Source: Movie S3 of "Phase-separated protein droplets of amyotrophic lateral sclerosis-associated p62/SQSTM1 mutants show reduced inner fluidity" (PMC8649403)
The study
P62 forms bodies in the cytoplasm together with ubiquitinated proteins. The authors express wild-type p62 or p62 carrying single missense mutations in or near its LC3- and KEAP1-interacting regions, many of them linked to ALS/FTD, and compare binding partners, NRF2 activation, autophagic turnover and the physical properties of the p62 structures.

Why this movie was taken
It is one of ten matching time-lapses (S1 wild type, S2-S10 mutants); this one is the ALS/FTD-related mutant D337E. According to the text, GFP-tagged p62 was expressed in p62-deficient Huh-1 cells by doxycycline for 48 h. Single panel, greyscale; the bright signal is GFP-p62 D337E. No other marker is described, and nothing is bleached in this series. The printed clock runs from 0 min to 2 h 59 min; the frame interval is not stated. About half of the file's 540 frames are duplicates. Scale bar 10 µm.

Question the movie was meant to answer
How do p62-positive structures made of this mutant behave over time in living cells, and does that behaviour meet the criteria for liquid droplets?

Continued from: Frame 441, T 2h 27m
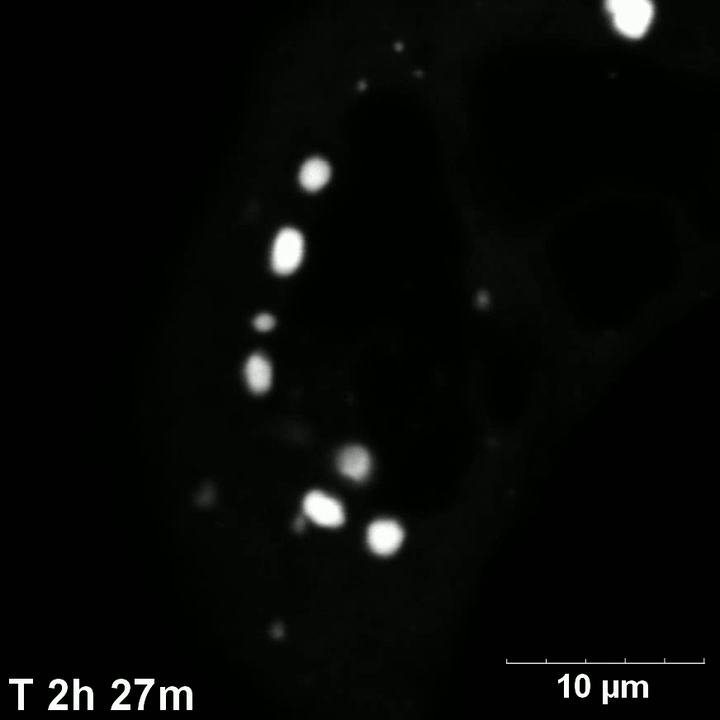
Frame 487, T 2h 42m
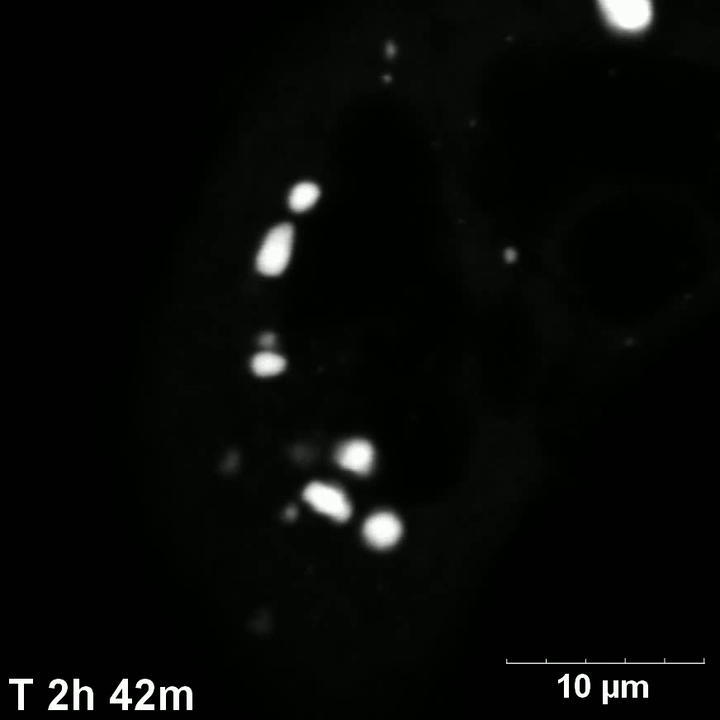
The D337E bodies in the outer row are again being drawn together, but only one pair comes near contact and none fuses. The uppermost body advances and retreats, then closes to about 0.5 µm from the fused pair; a dark gap stays visible, so fusion is not tested there. The small body lower in the row goes from about 2.6 to 1.2 µm, centre to centre, from its larger neighbour, leaving only a faint notch. As with the earlier pair, a thin barrier or different depths could delay coalescence.

That larger neighbour passes from an upright oval through nearly round at about 2 h 34-37 min to a sideways oval, consistent with squeezing now acting along the row. The uppermost body lengthens toward the fused pair from about 2 h 34 min, and the fused pair, oval until 2 h 39 min, tapers toward it within about 3 min. Filaments or flow are probably pulling or pinching both; turning could mimic these changes.

The angular body's relaxation did not last: from about 2 h 37 min it lengthens again to nearly 3 µm, while its neighbour at the inner edge stays mostly round. The central body brightens, probably returning to focus.

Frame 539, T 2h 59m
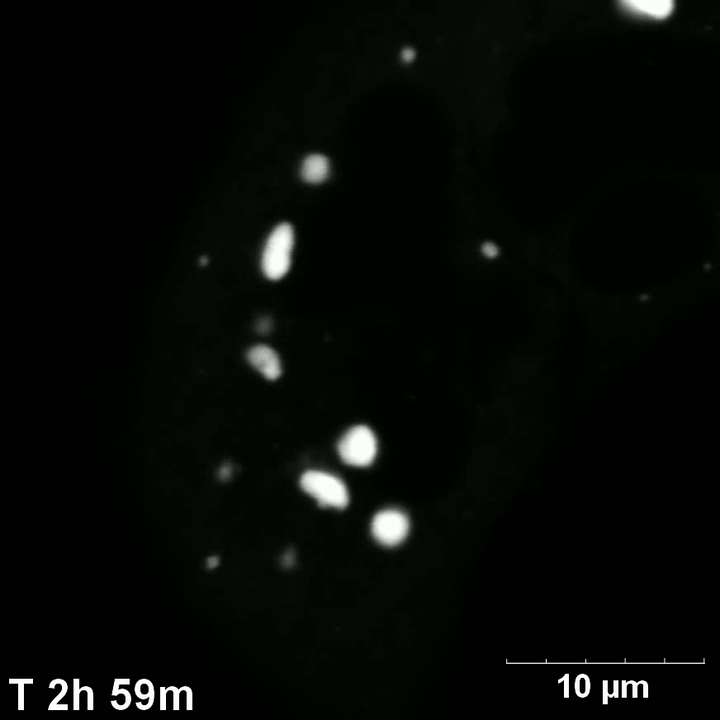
The two closest approaches in the outer D337E row come apart without fusing, so the forces gathering these bodies are reversible. The uppermost body rounds as its centre moves from about 3.1 to 4.5 µm from the fused pair, which loses its taper by 2 h 45-48 min, then becomes a faintly waisted rod. Lower down, the small body retreats from about 1.2 to 1.9 µm.

Its larger neighbour turns uneven at 2 h 56 min, then bent and mottled. An indenting vesicle or adhering lobes could explain this, but small bodies sharpen elsewhere as it dims, so a focus shift may expose its irregular cap.

The small body that has long lain beneath the angular one departs: from about 2 h 56 min it steps away over successive images and ends well clear, about 4 µm centre to centre. It had been near for two hours without joining, so it was probably held close rather than truly in contact. A slight bump left on the angular body's underside is unexplained; another tiny body or local pulling could make it.

Overall, rounding, recoil and occasional fusion support viscous, liquid-like D337E bodies; internal mobility remains untested here.

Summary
P62 is a scaffold and autophagy receptor. From other work, PB1 self-assembly and UBA-ubiquitin contacts condense it into bodies [PMC10643672]. In these p62-deficient cells, GFP-p62 D337E has already condensed at 0 min into smooth, mostly round bodies up to about 2 µm across, in a faint cytosol. Over three hours the cytoplasm shifts, gathers and deforms them individually, and many recover.

One pair stays about 1.5-2.5 µm apart, centre to centre, for over an hour. It coalesces within about a minute, between 1 h 24 and 1 h 25 min, and shortens to a stout oval by 1 h 38 min. The product is then stretched into a rod, recoils by 2 h 11 min and is rod-like again at 2 h 59 min. Probable captures of smaller bodies occur at the body nearest the inner edge (1 h 10-12 min), at the field's edge (1 h 23-31 min) and at the angular body (1 h 38-45 min). That angular body becomes a rod by 2 h 10 min, relaxes by 2 h 27 min, then lengthens again. Most large bodies persist, and no autophagic removal is resolved.

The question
Partly answered. D337E bodies meet the visible criteria for liquid-like droplets: they are mostly round (0 min), coalesce (a small body absorbed at 1 h 10-12 min; a pair joined at 1 h 25 min and one oval by 1 h 38 min), and recover after deformation (1 h 58 min to 2 h 11 min; 2 h 19 min to 2 h 27 min). Rounding over roughly ten minutes suggests viscous material, although continuing external forces could slow it.

Rotation, focus changes and a single plane weaken individual shape readings. A soft gel could mimic some recoil; earlier work called wild-type p62 bodies in Huh-1 cells low-liquidity gels [PMC7782522]. In the matching wild-type movie, bodies merge much more, from about thirteen resolved objects to five, against roughly twelve to ten here, but one field each, with different spacing, cannot establish a mutant effect. Nothing is bleached here; in the companion bleaching movies the bleached centre of one D337E body evens out over about 5-10 min, somewhat later than in one wild-type body. The authors' later commentary reports reduced inner fluidity for all their mutants [PMC11864674].

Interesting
1. Contact and fusion are uncoupled. One small body lies against a large one at 50-56 min, leaves, then merges within 2 min at 1 h 10-12 min; the pair waits over an hour; another small body stays beside the angular one for two hours and departs near 2 h 57 min. A membrane or surface coat could block merging, but different depths could explain it. Confidence: moderate for the delay, low for its cause. Test with fast 3D imaging plus membrane and LC3 markers, then correlative electron microscopy.

2. The outer row lies beside a large dark region, probably the nucleus although a vacuole is not excluded, and its bodies often elongate along that border. Perinuclear filaments or pressure may squeeze and gather them. Confidence: moderate for the arrangement, low for the mechanism. Label nucleus, vimentin, actin and microtubules, then depolymerise each filament system in turn.

3. Some bodies look uneven inside: a faint one beside the angular body appears ring-like at 1 h 12 min, and one in the outer row is mottled at 2 h 59 min. Enclosed vesicles, p62-poor pockets or membrane indentation are possible, but defocus can create rings, and the brightest bodies saturate later, hiding any such structure. Confidence: low. Test with super-resolution z-stacks, ubiquitin and membrane labels, and electron tomography.

